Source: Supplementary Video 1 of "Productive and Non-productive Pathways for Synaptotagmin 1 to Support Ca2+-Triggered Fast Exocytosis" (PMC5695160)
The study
The authors rebuild synaptic vesicle fusion without cells, from purified recombinant rat proteins and synthetic lipids. They watch single vesicles meet a flat supported bilayer and test what the calcium sensor synaptotagmin 1 (Syt1) and Ca2+ do to docking and fusion driven by SNARE proteins.

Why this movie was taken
It is a representative recording with Syt1 and Ca2+ both present. Vesicles about 100 nm wide carry VAMP2 and Syt1 (1:1) and were premixed with 500 µM Ca2+ before injection. The bilayer, on PEG-lipids over quartz, holds syntaxin 1A, SNAP-25 and PIP2 and is not itself labelled. The grey signal is DiI, a lipid dye in the vesicle membrane, seen by TIRF (532 nm laser). The authors score an immobilised spot as a docked vesicle and two-dimensional spread of dye as fusion. The image fills the right half; the left half is black and not explained. 20 ms per frame, 10 s taken from a 1 min recording, played in real time. The imaging area is about 55 × 110 µm, probably this right half; no scale bar.

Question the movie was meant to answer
With Syt1 and Ca2+ present, how often do vesicles dock and fuse, and how long is the delay between the two?

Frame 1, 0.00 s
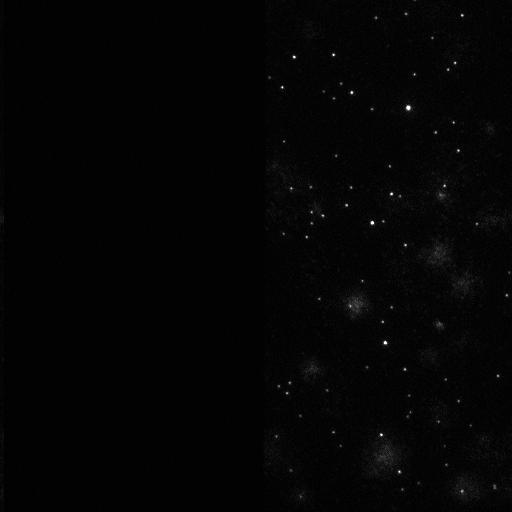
This is the last step of neurotransmitter release, rebuilt from a few purified parts. VAMP2 on each vesicle zippers with syntaxin 1A and SNAP-25 in the flat bilayer, and that pulls the two membranes together until they merge. In other work, Ca2+-bound Syt1 inserts its C2 domains into acidic lipid, especially PIP2, which can tether vesicles and speed fusion. Because Ca2+ was already with the vesicles before injection, no calcium step will synchronise them. Each vesicle starts its own clock on arrival, and the experiment asks how often vesicles dock and fuse, and how long they wait in between.

Fusion is probably already under way. Several dozen compact DiI spots are vesicles at the bilayer, though one frame cannot show that they are immobilised. The few much brighter ones may be larger vesicles or clusters. About ten diffuse clouds, the widest roughly 10 µm across, fit dye that has entered the unlabelled bilayer and spread there. At typical lipid diffusion rates, the broad clouds would be a second or more old, and the small dense ones only fractions of a second. Vesicles floating out of focus are a less likely explanation, since TIRF excites only a thin layer. Spots inside clouds may be unfused neighbours. The delay itself cannot be read yet.

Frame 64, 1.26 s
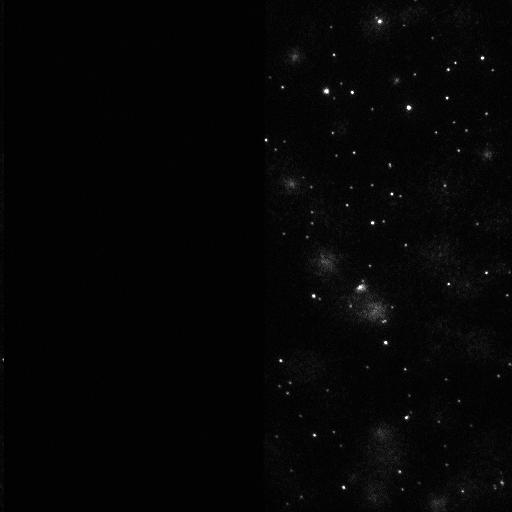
Vesicles are docking and fusing continually, with about 22 clear fusions since the start, and two kinds of wait now appear. The quick route dominates: thirteen of these vesicles landed and began spreading their dye within about 0.1 s. Of three bright newcomers that landed in the middle of the field one after another, two took about 0.1 s and the third about 0.25 s. Others waited longer: three vesicles present at the start, in the two end regions, stayed compact for at least 0.9 to 1.0 s before fusing.

Many others, including several bright ones, neither moved nor fused, which supports stable docking. Some new arrivals have also held for 0.6 s or more. This spread of waits probably reflects how many SNARE and Ca2+-bound Syt1 molecules are engaged at each contact; non-functional contacts could explain the stragglers.

The new clouds widen to several micrometres and dim within a second, while the original ones fade. The two brightest spread at roughly 1.6 to 2 µm²/s, as free lipid in a fluid bilayer should. Dye spread proves lipid mixing, but hemifusion could also spread outer-leaflet dye, so pore opening remains untested.

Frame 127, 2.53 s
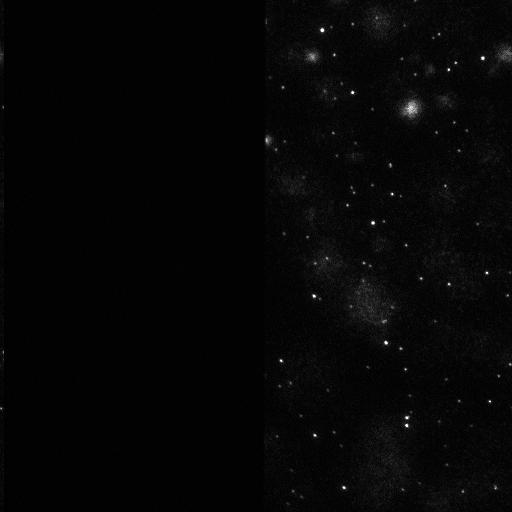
The vesicles keep fusing one by one, about 19 in this interval, at sites scattered across the bilayer, as expected when calcium was present before each landed. Quick delays recur: seven vesicles fused within 0.1 s of landing, and a bright one near the top began spreading its dye about 0.02 s after it appeared. Yet eight others waited 0.7 s or more. The brightest vesicle, docked since the start, held for at least 2.1 s, another near it for about 1.4 s, and one at the field's edge for about 2.1 s. Syt1 and Ca2+ therefore do not make every docked vesicle fuse at once; these late fusers show that some slow contacts were competent rather than dead.

The brightest vesicle flared as its cloud began, with no second vesicle landing on it. Dimmer vesicles that fuse after a pause do the same, their total DiI signal roughly doubling. The flare therefore belongs to fusion itself. Probably crowded DiI is dequenched, or dye entering the bilayer is better excited, lying deeper in the evanescent field or better aligned to the light (PMC8631473).

Docking also continues: two newcomers have stayed compact for at least 0.65 and 0.85 s. Other vesicles pass as streaks for a frame or two, moving up to about 4 µm in 20 ms along the field's long axis. They are probably carried by flow and never dock.

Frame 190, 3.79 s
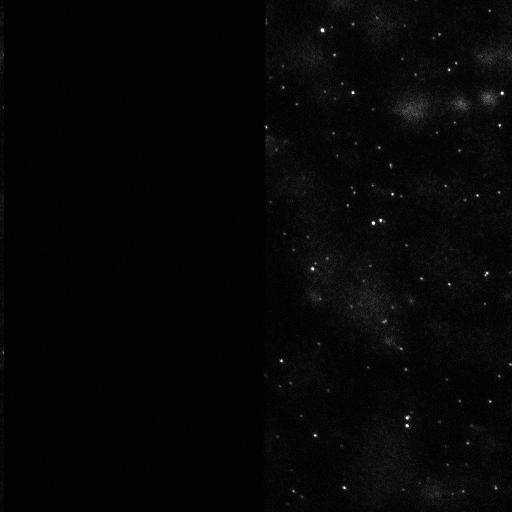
Both quick and slow fusion continue, with about 19 events in this interval, so the mixture of delays is a lasting feature of this population. Eight vesicles landed and spread their dye within about 0.1 s, including a bright one near the far end and a faint one mid-field. Of two neighbours beside the brightest cloud, one took about 0.04 s and the other about 0.2 s. Three bright vesicles already docked held far longer: two for about 2.5 and 2.85 s, and one, present since the start, for at least 2.9 s. Contacts that have stayed quiet for seconds can therefore still fuse.

The neighbouring fusions could be chance, and nothing here shows that one triggered another.

Docking still feeds the supply. One vesicle landed beside a bright, unfused one, and both have stayed compact for over 0.8 s; their closeness evidently does not force fusion. Probably each contact depends on its own set of engaged SNAREs and Syt1.

The brightest vesicle's cloud widened from about 5 to 8 µm while dimming, as expected for dye diffusing in a fluid bilayer. No second compact vesicle is left at its centre, which again argues against a second landing.

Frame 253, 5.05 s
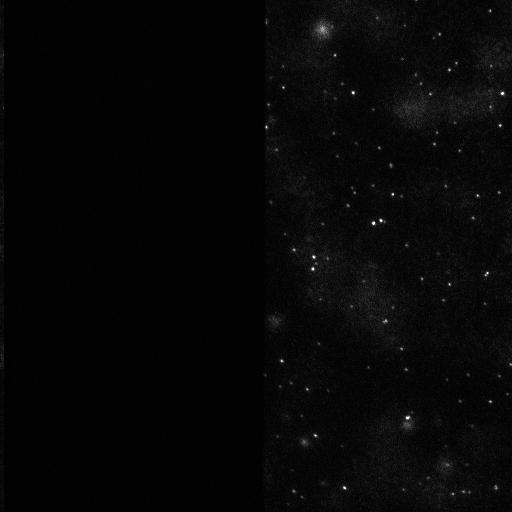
The vesicles keep their separate clocks: of about sixteen fusions in this interval, ten fall in the last 0.6 s, a mild clumping that independent events can produce by chance. Nine vesicles fused within 0.1 s of landing. Among them, one at the side edge and one toward the far end began spreading dye about 0.02 s after they appeared, and another bright newcomer, also toward the far end, took about 0.04 s.

Two established vesicles had much longer waits. A bright one near the top, docked for about 2.8 s, flared as its dye began to spread, as other fusing vesicles have done. One of a close pair fused after about 3.3 s, yet its partner, under 2 µm away, stayed compact, again pointing to local control by each contact's SNAREs and Syt1.

Several bright vesicles stayed docked throughout, while neighbouring older clouds blended into one dim band, as expected in a continuous fluid bilayer.

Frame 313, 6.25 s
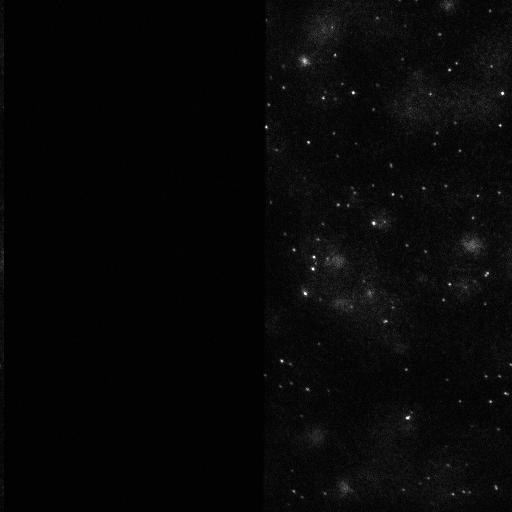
Newcomers and long-docked vesicles both fuse: of about eighteen clear events, ten came from vesicles that had landed only 0.02 to 0.12 s earlier, including a very bright one near the side edge. Because Syt1 met Ca2+ before arrival, it was probably ready at contact, leaving SNARE assembly to set the delay.

Seven others came from vesicles docked for about 1.8 to 5.4 s, while most docked ones stayed compact. A high early chance of fusion followed by a slow tail lasting many seconds would fit, probably because contacts differ in how many SNAREs and Syt1 molecules engage.

In a bright mid-field pair, one vesicle fused after about 2.7 s and its dye spread beneath its partner, which remained compact for another 0.6 s. The survivor of the earlier pair has also lasted 1.2 s more, so a neighbour's fusion does not promptly trigger the next. Meanwhile at least two newcomers have docked without fusing.

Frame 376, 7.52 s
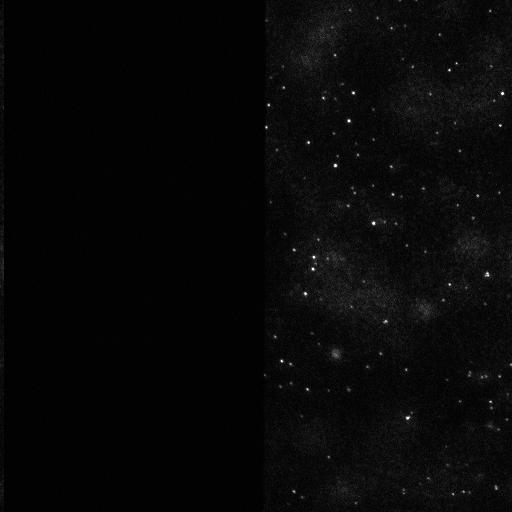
Fusion continues with both quick and slow delays, in about thirteen clear events. Six vesicles fused within about 0.12 s of landing. Two of them appeared as bright compact spots, a very bright one in mid-field that spread its dye after about 0.04 s and one lower down after about 0.08 s. The first cloud then widened and dimmed, as before. A third newcomer, near the side edge, stayed compact for about 0.26 s. At least two dim vesicles, docked for about 0.6 and 1.1 s, also turned into faint clouds. The slow tail therefore includes dim vesicles as well as bright ones, so vesicle brightness does not simply set the wait.

Docking is still being replenished: one bright newcomer has held for over 0.4 s, and a third vesicle joined a close pair and has stayed compact for about 0.9 s. Beside the now faded cloud, the survivor of the mid-field pair has lasted another 1.3 s. Contacts this close still hold separately, probably because each lacks enough productively assembled SNAREs, though some may be inactive.

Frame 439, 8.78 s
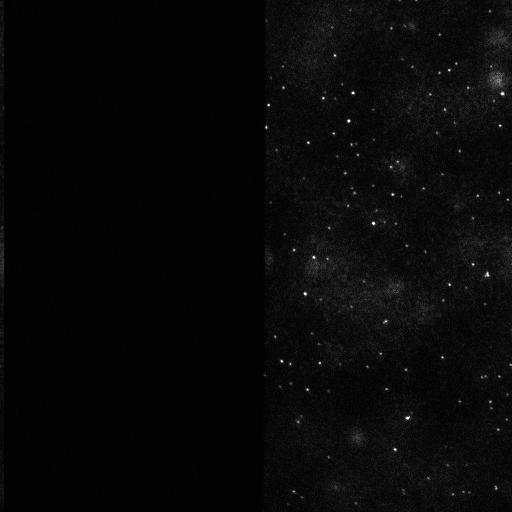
Newcomers now do most of the fusing: twelve of about fifteen events came within 0.1 s of landing. Among them were one vesicle in the upper corner and one in mid-field, which began spreading DiI about 0.02 to 0.04 s after they appeared. Some were very bright, and their clouds spread past docked vesicles 2–4 µm away that stayed compact. The slow route also continues: one member of a close group had held for about 4.8 s before its dye spread, and its bright partner remains docked.

Other vesicles touch the surface for only 0.02 to 0.14 s and leave no cloud. They shift position while visible, so they are probably passing or rolling visitors that never engaged enough Syt1–PIP2 or SNARE contacts to stop. No bright settled vesicle was seen to let go, so docking here looks hard to reverse over seconds.

Two newcomers have held for about 0.8 and 1 s. Arrival keeps replenishing the docked pool, while several bright vesicles remain unfused throughout.

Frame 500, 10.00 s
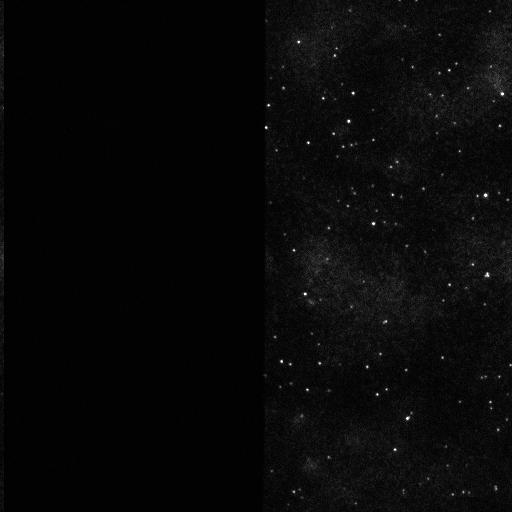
Docking, rapid fusion and delayed fusion all continue to the end, so supply has not run out, though with about nine clear fusions this stretch is quieter than earlier ones. Quick fusion persists: a bright vesicle low in the field spread its dye within about 0.06 s of landing, and a faint one about 2 µm from a docked bright vesicle took under about 0.2 s. A third held for about 0.4 s. Five long-docked vesicles also fused, after about 1 to 4 s, including the bright survivor of the close group near the older clouds.

One bright visitor stayed in view for only about 0.1 s, shifting by about 1 µm, and left no cloud, so it was probably never captured. Another bright newcomer, near the top, spread dye within about 0.04 s of landing, yet a compact spot has remained there for over 0.8 s. Probably one of two joined vesicles fused, or lipid mixing stopped part-way.

Many older vesicles remain docked. Overall, most vesicles seen both to land and to fuse did so within about 0.1 s, with a tail reaching several seconds and a large unfused pool. Syt1 and Ca2+ probably favour the fast route, but only recordings without them could show that.

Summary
VAMP2 on each vesicle pairs with syntaxin 1A and SNAP-25 in the bilayer, pulling the membranes together until their lipids mix. In other work, Ca2+-bound Syt1 grips PIP2-rich membrane and speeds this. Calcium was present beforehand, so each vesicle ran its own clock from arrival.

At 0 s about 80 vesicles sat at the bilayer beside about ten DiI clouds, so fusion was already under way. It then continued throughout, about 75 events in the first 5 s and 55 in the second, though faint clouds are harder to see later. Newcomers often spread their dye within 0.1 s of landing. Others stayed compact for up to 5 s or more first; the brightest vesicle of the opening view held for at least 2.1 s. Clouds spread at roughly 1.6 to 2 µm²/s, as dye in fluid bilayer should, and blended into hazy bands by 5–10 s. Arrivals outpaced losses, so the docked pool grew to roughly 140. Passing visitors came and went without docking.

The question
Largely answered for this recording. I count about 130 clear fusions in 10 s, about 13 per second over this area; faint ones may be missed. For 120 of them the landing is visible too. About 55% of these fused within 0.1 s and about three quarters within 0.5 s, with a median near 0.08 s; 31 waited longer (for example at 3.79 and 6.25 s). Another roughly 125 newcomers held for at least 0.5 s. So about 40% of roughly 210 arrivals fused within half a second.

Delays of one or two frames are at the 20 ms limit, and unfused vesicles may fuse after the movie ends. Dye spread shows lipid mixing, not pore opening. The effect of Syt1 and Ca2+ needs recordings lacking each; in a different, pore-spanning bilayer, vesicles with VAMP2 alone fused with a half-time of about 1 s (PMC6349546).

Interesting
First, about half the vesicles docked at 0 s are still compact at 10 s while newcomers fuse beside them. They may have too few productive SNAREs or inactive complexes. The persistence is clear, the cause a guess. Bleaching-step counts of labelled VAMP2 and Syt1 on each vesicle could test it.

Second, neighbours behave independently. Close groups form, such as one near the side edge with one vesicle at 2.53 s, two at 5.05 s and three from 7.52 s. But pairs within 2 µm are no commoner than random placement predicts (16 against about 22 near the end), and fusions close in space and time are not in excess (7 against about 6). Clustering or triggering is therefore unsupported, although contacts closer than about 1 µm can merge optically. The same tests on longer recordings would be more sensitive.

Third, fusion itself brightens the dye: vesicles that had settled roughly doubled their total DiI signal as it spread. Dequenching, stronger evanescent light or better alignment with polarised light could each contribute (PMC8631473). Varying the DiI fraction and polarisation would separate these; a content dye would test pore opening.

